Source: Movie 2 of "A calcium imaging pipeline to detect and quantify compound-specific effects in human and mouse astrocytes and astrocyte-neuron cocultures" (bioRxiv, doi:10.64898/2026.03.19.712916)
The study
The authors film calcium signals in cultured mouse and human astrocytes, detect individual events with AQuA software, and measure their fluorescence, amplitude, frequency, duration and area before and after adding compounds.

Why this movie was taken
It belongs to the tests of the pipeline on mouse cortical astrocytes grown without neurons. The cells carry membrane-targeted GCaMP6f (Lck-GCaMP6f), a calcium sensor that is brighter when calcium rises, delivered by AAV under the astrocyte promoter GFAP. Live widefield imaging, 40x air objective, 37°C. A single panel in false colour, apparently from dark purple (low) to pale yellow (high). The label at top left reads "Baseline" at first and "ATP" later; ATP, a purinergic receptor agonist, is added to the well at 50 µM final. The paper gives 300 ms between frames for astrocyte recordings; no clock is printed, and playback speed and any gap between the two parts are not stated. Many frames in the file are duplicates. Scale bar 100 µm.

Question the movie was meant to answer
Does the calcium signal of astrocytes cultured without neurons differ before and after ATP is added, and if so where in the cell, when and for how long?

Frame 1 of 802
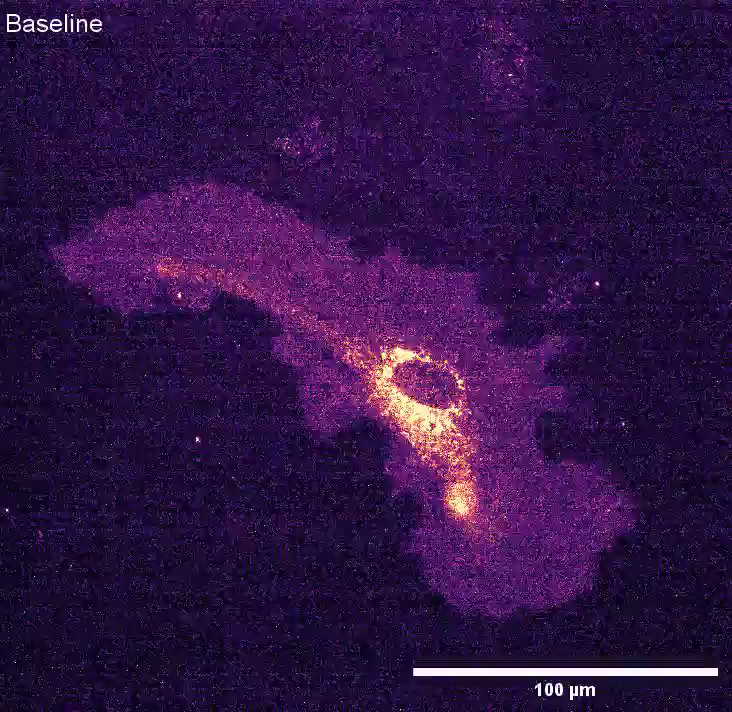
A single cortical astrocyte, grown without neurons, lies spread flat over about 200 µm, with broad thin lamellae at both ends instead of the bushy branches astrocytes form in tissue. Lck-GCaMP6f is anchored by its lipid tail mainly to the plasma membrane, so it reports calcium close to that membrane, including in the thin sheets.

In astrocytes generally, calcium is kept low by pumps that return it to the ER or expel it. ATP activates P2Y receptors, whose Gq–phospholipase C pathway makes IP3 and opens ER calcium channels; P2X channels and store-operated entry can add calcium from outside. The experiment asks how this cell, without neuronal input, changes its calcium when ATP arrives.

Now, at baseline, the astrocyte appears to be at rest across most of its surface: both lamellae are uniformly dim, with no discrete hotspot or wavefront. The brightest signal surrounds the dark, sensor-poor nucleus and tapers along the cell's axis, ending in a spot about 40 µm from the nucleus. This probably reflects sensor held in Golgi, ER or endosomal membranes and the thicker cell body, more than high calcium. One frame cannot exclude a local calcium event, especially at that spot; a calcium event should fade, whereas accumulated sensor should persist.

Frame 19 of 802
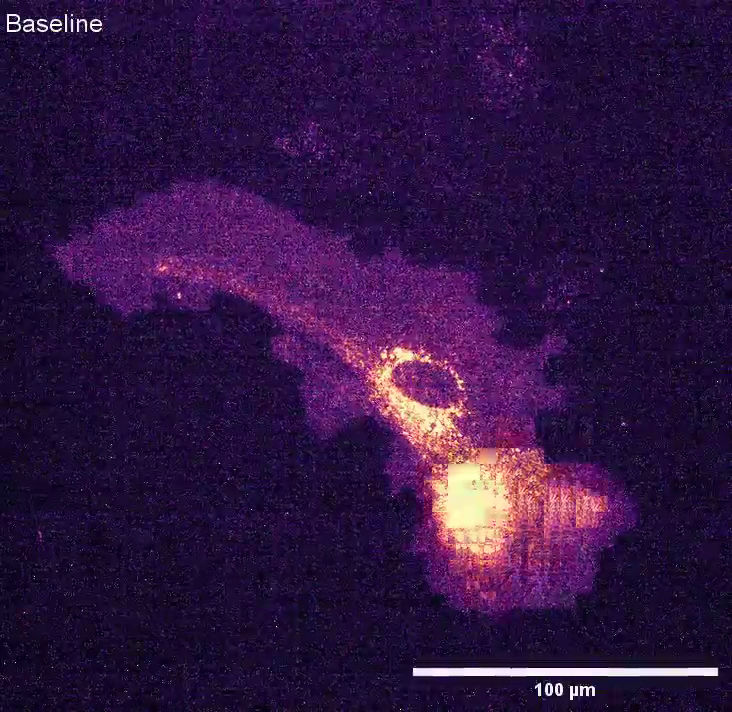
The astrocyte is spontaneously active before any ATP arrives: one flank and one lamella raise calcium locally, with very different strength. First the convex-flank sheet beside the nucleus flickers in a patch under 10 µm wide, then fires again from its outer protrusion; this weak rise shifts about 15 µm along the flank and is gone before the next begins. Then a much stronger rise ignites in the lamella beyond the perinuclear spot. By now it has spread over much of that lamella, its brightest part lying about 15 µm closer to the cell body and engulfing the spot; compression blurs the exact front.

A travelling rise suggests regeneration, probably ER IP3 receptors releasing calcium that sensitises their neighbours, perhaps with entry across the plasma membrane. The weak flank events probably failed to recruit enough channels to spread. The opposite lamella and most of the perinuclear region stay unchanged, so the signal is still confined to one territory. The spot stayed steady until this event reached it, supporting accumulated sensor.

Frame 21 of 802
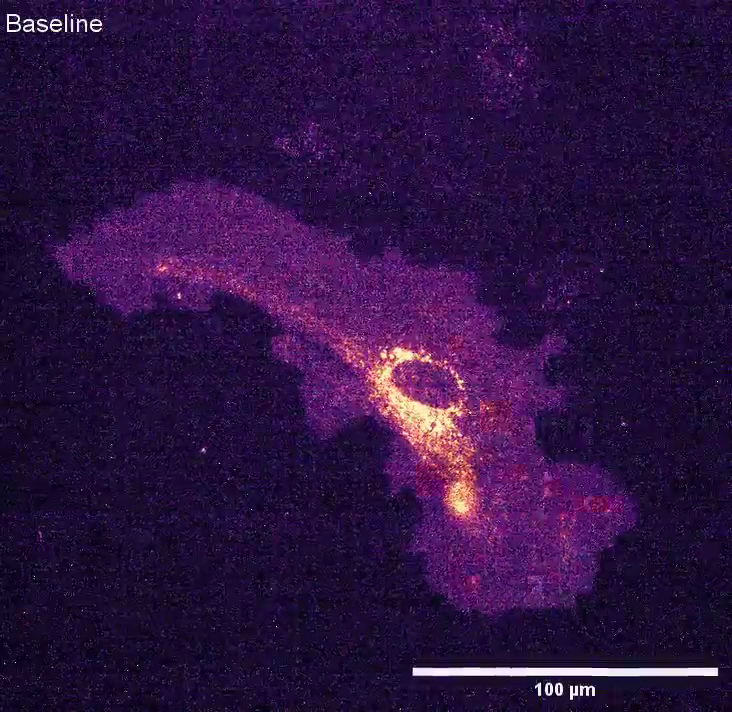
The lamella's calcium event is over, and the territory is back at rest. In a single file step the strong rise falls to the dim level seen before it began, with no sign that it went on to the nucleus or the opposite lamella. Calcium release or entry has therefore stopped, and clearance has caught up: probably ER channels closed as local calcium inhibited them, while SERCA refilled the ER and plasma-membrane pumps and exchangers expelled the rest. A thin sheet, with much membrane for little cytosol, should clear quickly.

The true decay cannot be timed from one step. Soluble GCaMP6f lets go of calcium with a half-time of about 60 ms at 37°C in vitro [PMC5138832], so the sensor itself need not delay the fall much, but astrocyte events often fade over longer times, and acquired frames may be missing here. The faint blocky patches left behind are compression residue.

The spot beyond the nucleus survives the event at about its earlier brightness, further favouring accumulated sensor over sustained calcium.

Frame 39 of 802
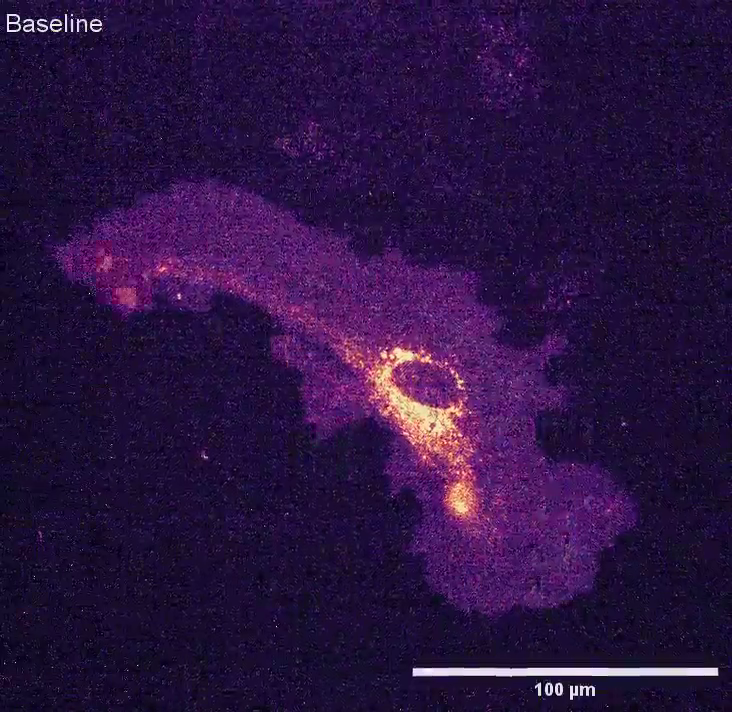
After a quiet spell, the astrocyte fires again, now in territories outside the lamella of the large event. A calcium rise starts at the tip of a thin flank sheet beside the nucleus, moves about 20 µm inward to fill the sheet's broader part, then is almost gone. A smaller, brief rise appears at about the same time across the cell, some 30 µm away. The cytoplasm between them stays unchanged, so they probably arose independently.

Now two weak foci about 13 µm apart light up at the far tip of the opposite lamella, silent until now; they may be separate sites or parts of one event. Starts at thin edges fit local entry through membrane channels, with ER release possibly carrying the flank event inward, but the sensor cannot separate these sources. With no neurons present, the triggers must be non-neuronal, perhaps spontaneous channel openings or ATP the cells release. The perinuclear signal and spot remain steady, as expected of accumulated sensor.

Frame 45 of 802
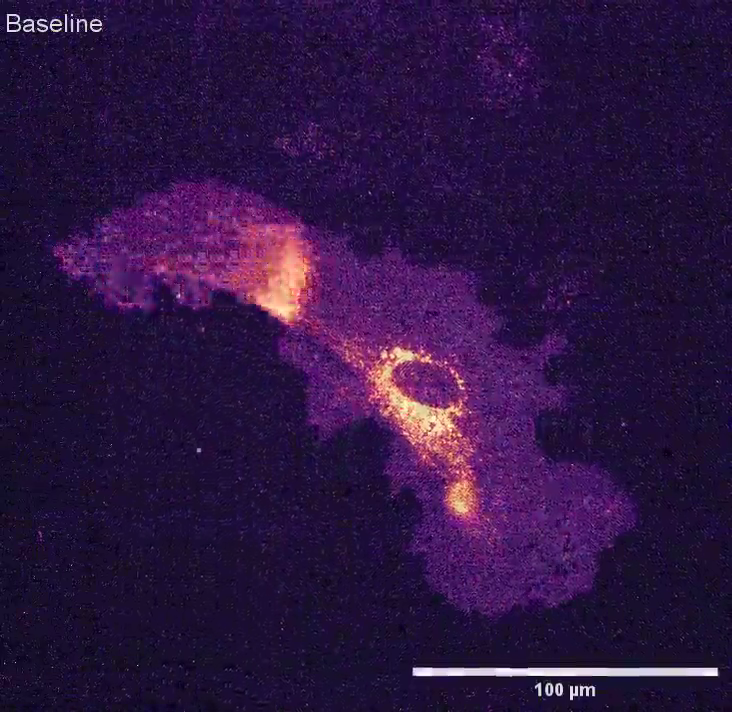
The two weak foci have grown into a strong calcium wave, so they were most likely the start of one event. The rise first fills about 50 µm of the lamella's tip, then its front advances roughly 35 µm toward the nucleus while the tip behind returns nearly to rest. It is now a weaker band across most of the lamella's width, about 40 µm short of the nucleus.

A sharp front with recovery behind it argues against simple diffusion from the tip. Each patch probably releases ER calcium through IP3 receptors, triggers the next, then shuts down as pumps clear it and receptors become temporarily inactivated, which would favour one-way travel. Entry at the edge may still have started it.

The dimming suggests the wave is weakening, perhaps from less IP3 or receptor density inward, or dilution in thicker cytoplasm. Uncertain frame timing prevents a reliable speed estimate. The perinuclear region and opposite lamella remain uninvolved.

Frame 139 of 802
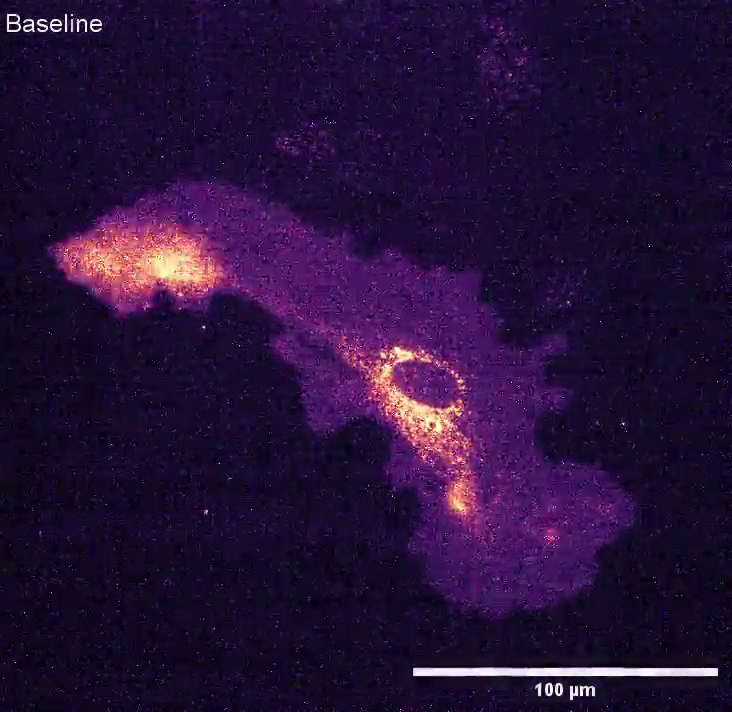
The tip territory that launched the last wave fires again, so it is a recurring initiation region. That earlier wave faded about 35 µm short of the nucleus. In between, the convex-flank sheet fired on its own: a focus grew to fill the sheet, about 25 µm across, and faded without visibly leaving it. The cell then looked quiet, a pause that probably let ER stores refill and IP3 receptors recover from inactivation.

The new rise starts not at the extreme tip but about 30 µm inside it, where a faint, persistent streak from the perinuclear region ends, and in one step spreads both out to the tip and farther inward, now covering about 55 µm along the concave margin. An interior start favours ER release over entry at the edge. The streak probably marks organelles carrying extra sensor, so ER may be concentrated there, though the same rise would also look brighter.

A weak focus a few micrometres wide lingers in the other lamella, about 30 µm from the perinuclear spot, shifting by roughly 10 µm since it appeared just before the tip event. The cytoplasm between stays at rest, suggesting an independent local release or entry.

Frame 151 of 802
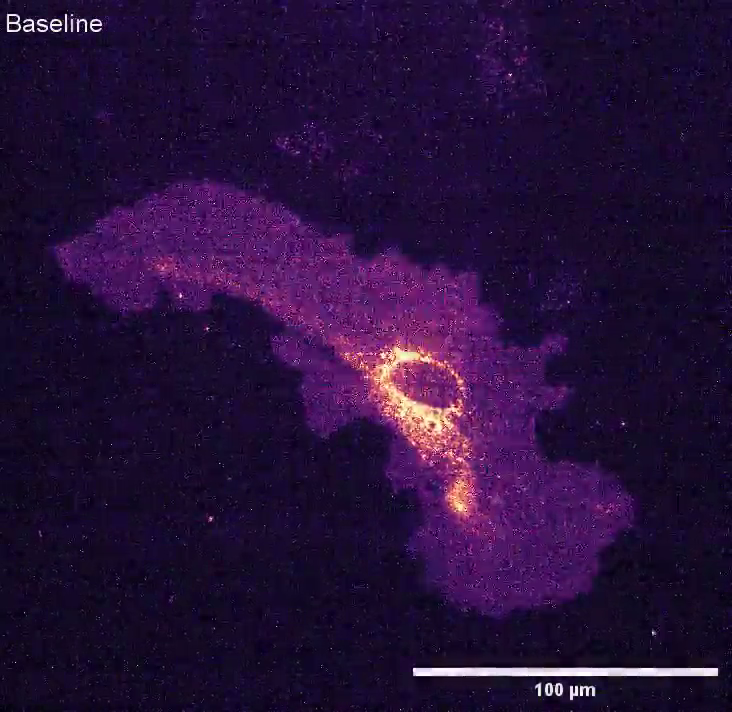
The astrocyte carries this wave from the lamella tip to the nuclear border, a peak shift of about 75 µm. The tip recovers while the band moves inward; the band dims partway, then rebounds to its strongest just before the nucleus and is nearly gone in the current frame. That rebound argues for renewed release along the route, probably by IP3 receptors on denser perinuclear ER. It also corrects my frame 45 reading: dimming did not mean the wave was dying, and release need not weaken inward.

Meanwhile, the other lamella fires strongly beyond the spot while a small separate focus starts in the convex-flank sheet. The lamella's rise then weakens as the flank fills, and signal bridges the gap between them. From the flank a weaker trail runs along the convex margin, past the nucleus, toward the incoming tip wave. The two approach from opposite sides, then appear as one strong rise at the nuclear border, after which both fade. Two waves that meet should stop, because each runs into cytoplasm whose receptors the other has just inactivated; that is my guess for the quick ending.

So baseline territories can start separately yet reach one another. The spot and remaining perinuclear signal persist, supporting accumulated sensor; nuclear calcium cannot be judged because the nucleus holds little sensor.

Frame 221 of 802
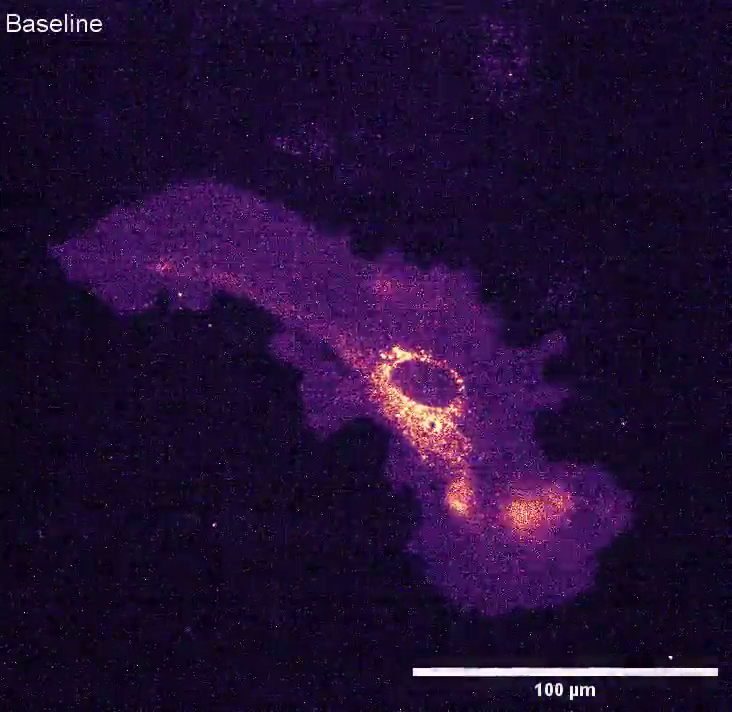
The astrocyte clears the last wave, then fires its territories one after another. The concave-flank sheet beside the nucleus flickers weakly and repeatedly, first at its thin tip and then also in its broader part. After a pause the lamella tip fires strongly, but this time the rise fades about 50 µm along, far from the nucleus. The same start region can thus give a full wave or an abortive one, as models predict when release sites are barely coupled or pumping is strong [PMC4300085].

Next the convex-flank sheet ignites at its outer protrusion and fills about 30 µm. As it dims, a much weaker patch appears farther along the convex margin and moves toward the tip lamella, now some 50 µm from the flank sheet and about 20 µm from the nucleus. Its path and timing suggest a weak wave left by the flank event, relayed along the margin, rather than an independent start; the signal between was very faint.

A strong rise about 25 µm across now occupies the interior of the lamella beyond the perinuclear spot, grown from a faint focus about 10 µm away. It leaves the spot and outer margin at rest, so ER release seems at least as plausible as edge entry. Whether the flank event helped trigger it cannot be told.

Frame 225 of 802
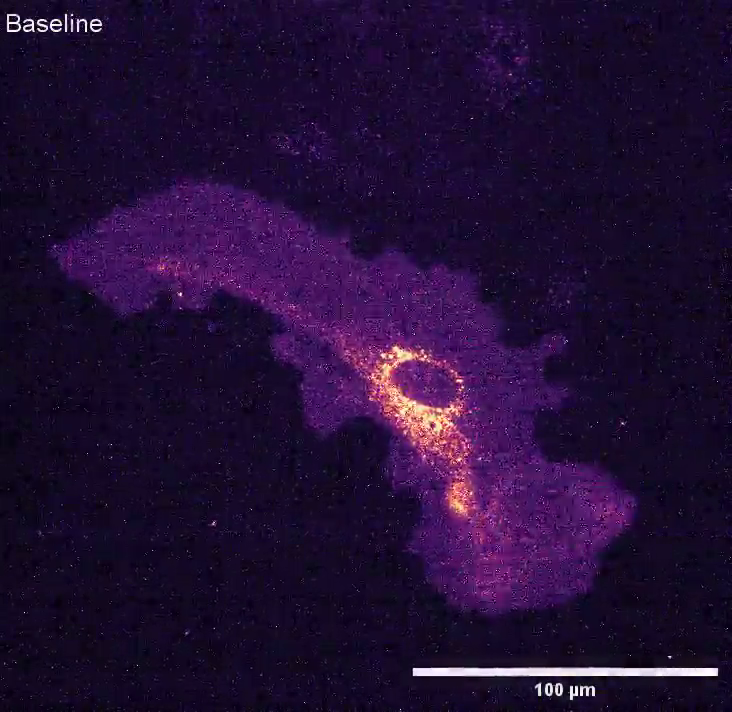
The astrocyte turns the focus inside the lamella into an outward-spreading calcium wave, which is nearly over now. The rise grows from about 25 to 50 µm across, reaching the lateral edge but not yet the far margin. By then its strongest calcium has moved to the advancing side nearest the perinuclear spot, while the original focus is no longer the peak. The lamella then falls close to rest, with faint signal left toward its lateral and far margins. This suggests the wave reached those margins last, although compression residue may contribute.

Spread from the interior favours ER release through IP3 receptors, with neighbouring sites recruited in turn; entry across the membrane facing the dish remains possible. The wave does not visibly invade the perinuclear cytoplasm, perhaps because IP3 or receptor sensitivity is too low there.

The weak patch travelling along the convex margin from the flank event fades without going on into the tip lamella, so its relay probably fell below the threshold for regeneration. The unchanged spot further supports accumulated sensor.

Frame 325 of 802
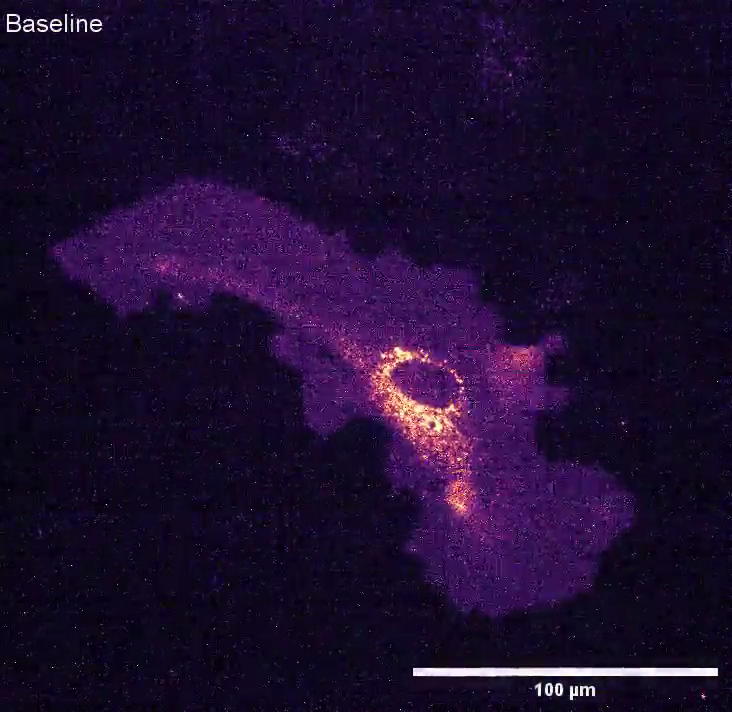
The astrocyte, still untreated, runs through its whole set of territories. After a long quiet spell the convex-flank sheet fires, dims, and fires again as the tip territory ignites near the streak's end. That rise becomes a full inward wave: its peak travels about 75 µm along the concave margin to the nuclear border, with the tip recovering behind it. Partway, a thin strip of raised calcium joins it from the convex margin on the flank side, and the two merge before fading beside the nucleus. This repeats the meeting seen at frame 151, so the flank and tip territories are probably coupled through the cytoplasm beside the nucleus.

Within a few steps the concave-flank sheet fires, from its thin tip into its broad part, and clears. Then the lamella beyond the spot starts near the spot's side, grows to about 50 µm and moves outward to the lateral edge, so waves here have no fixed direction. Such a series hints at a shared drive, perhaps IP3 rising through the cell, though chance remains possible.

After another pause, a focus about 15 µm wide now appears in the convex-flank sheet. The spot looks slightly dimmer, perhaps from bleaching, but its persistence still favours accumulated sensor.

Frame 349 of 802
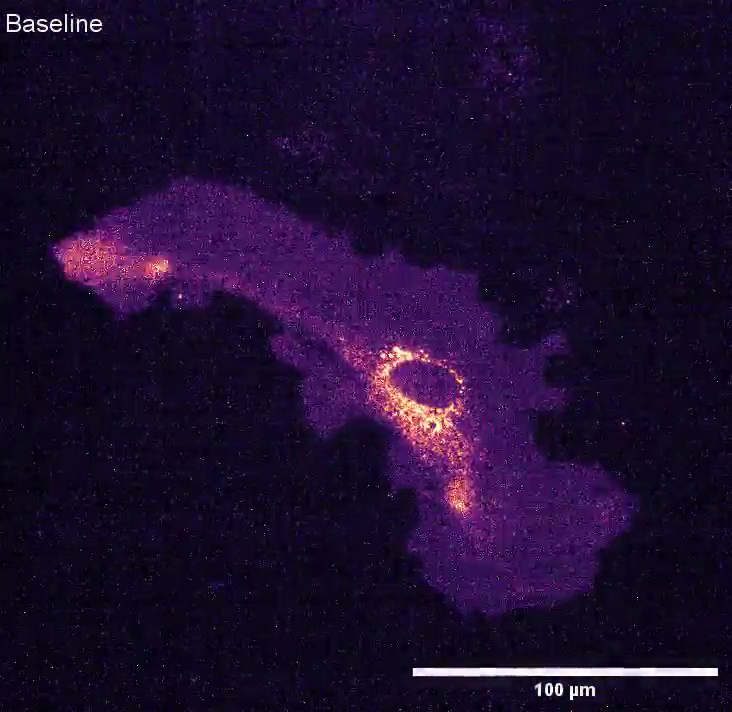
The astrocyte's lamella tip fires again, while the flank focus has ended without any spread being seen. The flank sheet clears first, and the cell then looks quiet until the tip lights up, so the flank event probably did not trigger this one; an unseen IP3 signal cannot be excluded.

The new rise begins as a small focus about 15 µm inside the very tip and spreads inward. Calcium now fills about 40 µm, with two peaks: a broad one at the tip and a compact one, about 8 µm wide, where the organelle streak ends. That streak end was already slightly brighter at rest, so extra sensor there would amplify an ordinary rise. Alternatively, clustered ER could form a hotspot that relays tip waves inward, and the streak's end has itself been the first place to light up before. Brightness alone cannot separate these.

The return of activity here reinforces the tip as a preferred region, with more than one starting point, probably because its IP3 receptors or entry channels are easily triggered. The rest of the cell stays at baseline.

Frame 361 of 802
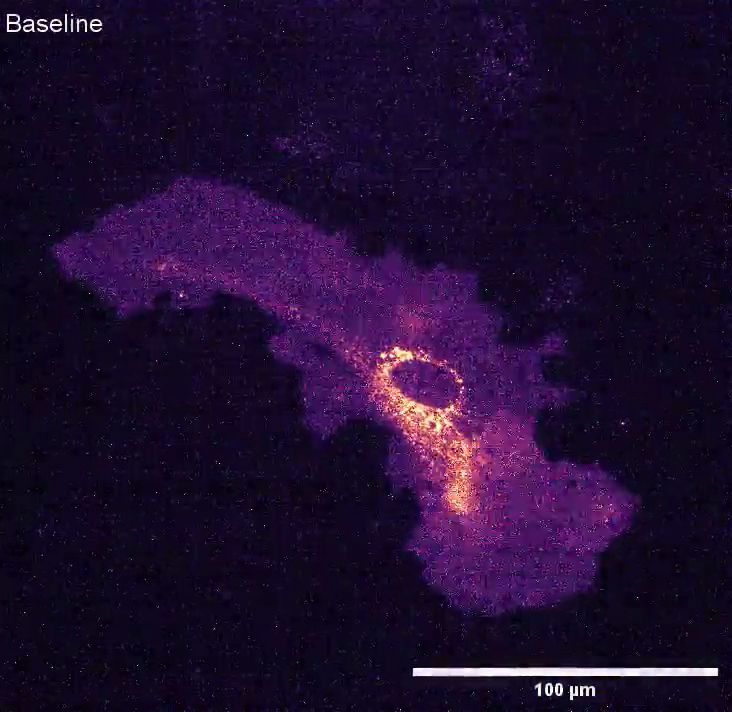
The astrocyte turns the tip event into another inward calcium wave, while the flank sheet and the other lamella fire in close succession. The wave's peak moves along the concave margin to about 75 µm from the tip, brightening as the tip recovers, then fades roughly 40 µm short of the nucleus. Its peak passes well beyond the streak end, so extra sensor there cannot explain it; relayed ER release through IP3 receptors fits better.

A flank focus spreads to about 15 by 35 µm. A small focus in the other lamella dies; then a strong event starts about 15 µm away and spreads to roughly 60 µm, dimming at its origin and peaking at the spot and near the lateral margin. Afterglow along the strand toward the nucleus shows that this lamella's waves can enter perinuclear cytoplasm, so the stop at frame 225 was not a fixed barrier.

As the flank event fades, a weak patch leaves it along the convex margin and is now beside the nucleus, on the way to the tip lamella. It is therefore probably the flank's onward wave, not a new start, as before frames 151 and 221. Clustering of events may thus reflect real contact between territories, alongside shared IP3 or released ATP.

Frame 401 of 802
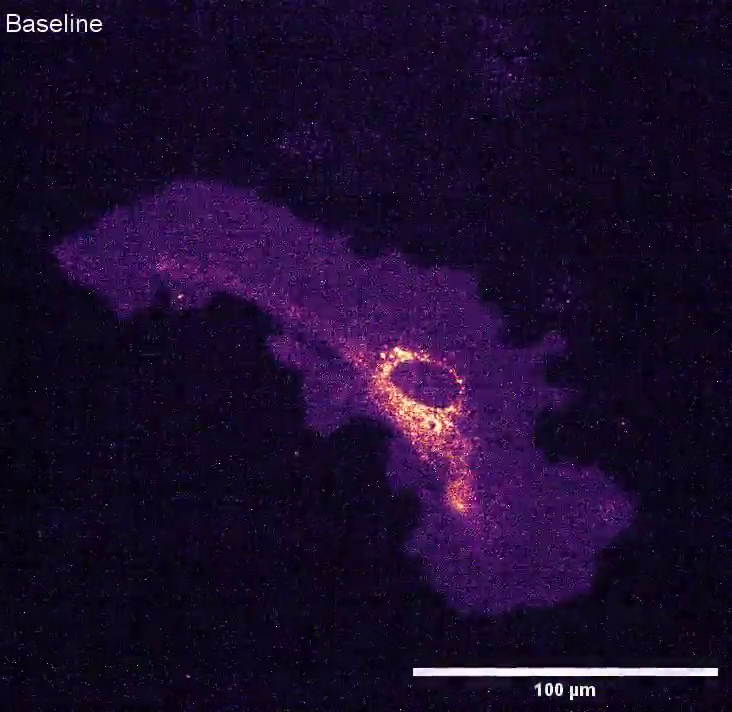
The astrocyte clears the calcium from its burst and returns to rest, still without ATP. The last moving signal is the weak patch on the convex margin: it goes on about 15 µm toward the tip lamella, beyond the nucleus, then dies. Its route away from the flank sheet, now some 50 µm in all, marks it as a weak travelling wave that failed where the tip wave had just passed, perhaps because receptors there were still inactivated.

The lamella beyond the spot becomes uniformly dim and the strand toward the nucleus loses its afterglow. That loss separates two signals: the transient part was calcium entering perinuclear cytoplasm, while the spot and granular signal that remain fit accumulated sensor.

Afterward only a very faint, brief rise appears in the convex-flank sheet. After near-simultaneous firing, several territories may be refractory together, with IP3 receptors recovering and SERCA refilling the ER, or a shared trigger such as IP3 may have fallen. Similar pauses occurred before, so this is not evidence that activity has stopped. The slight further dimming of the lamellae, shared by the cell-free background, is probably bleaching or illumination.

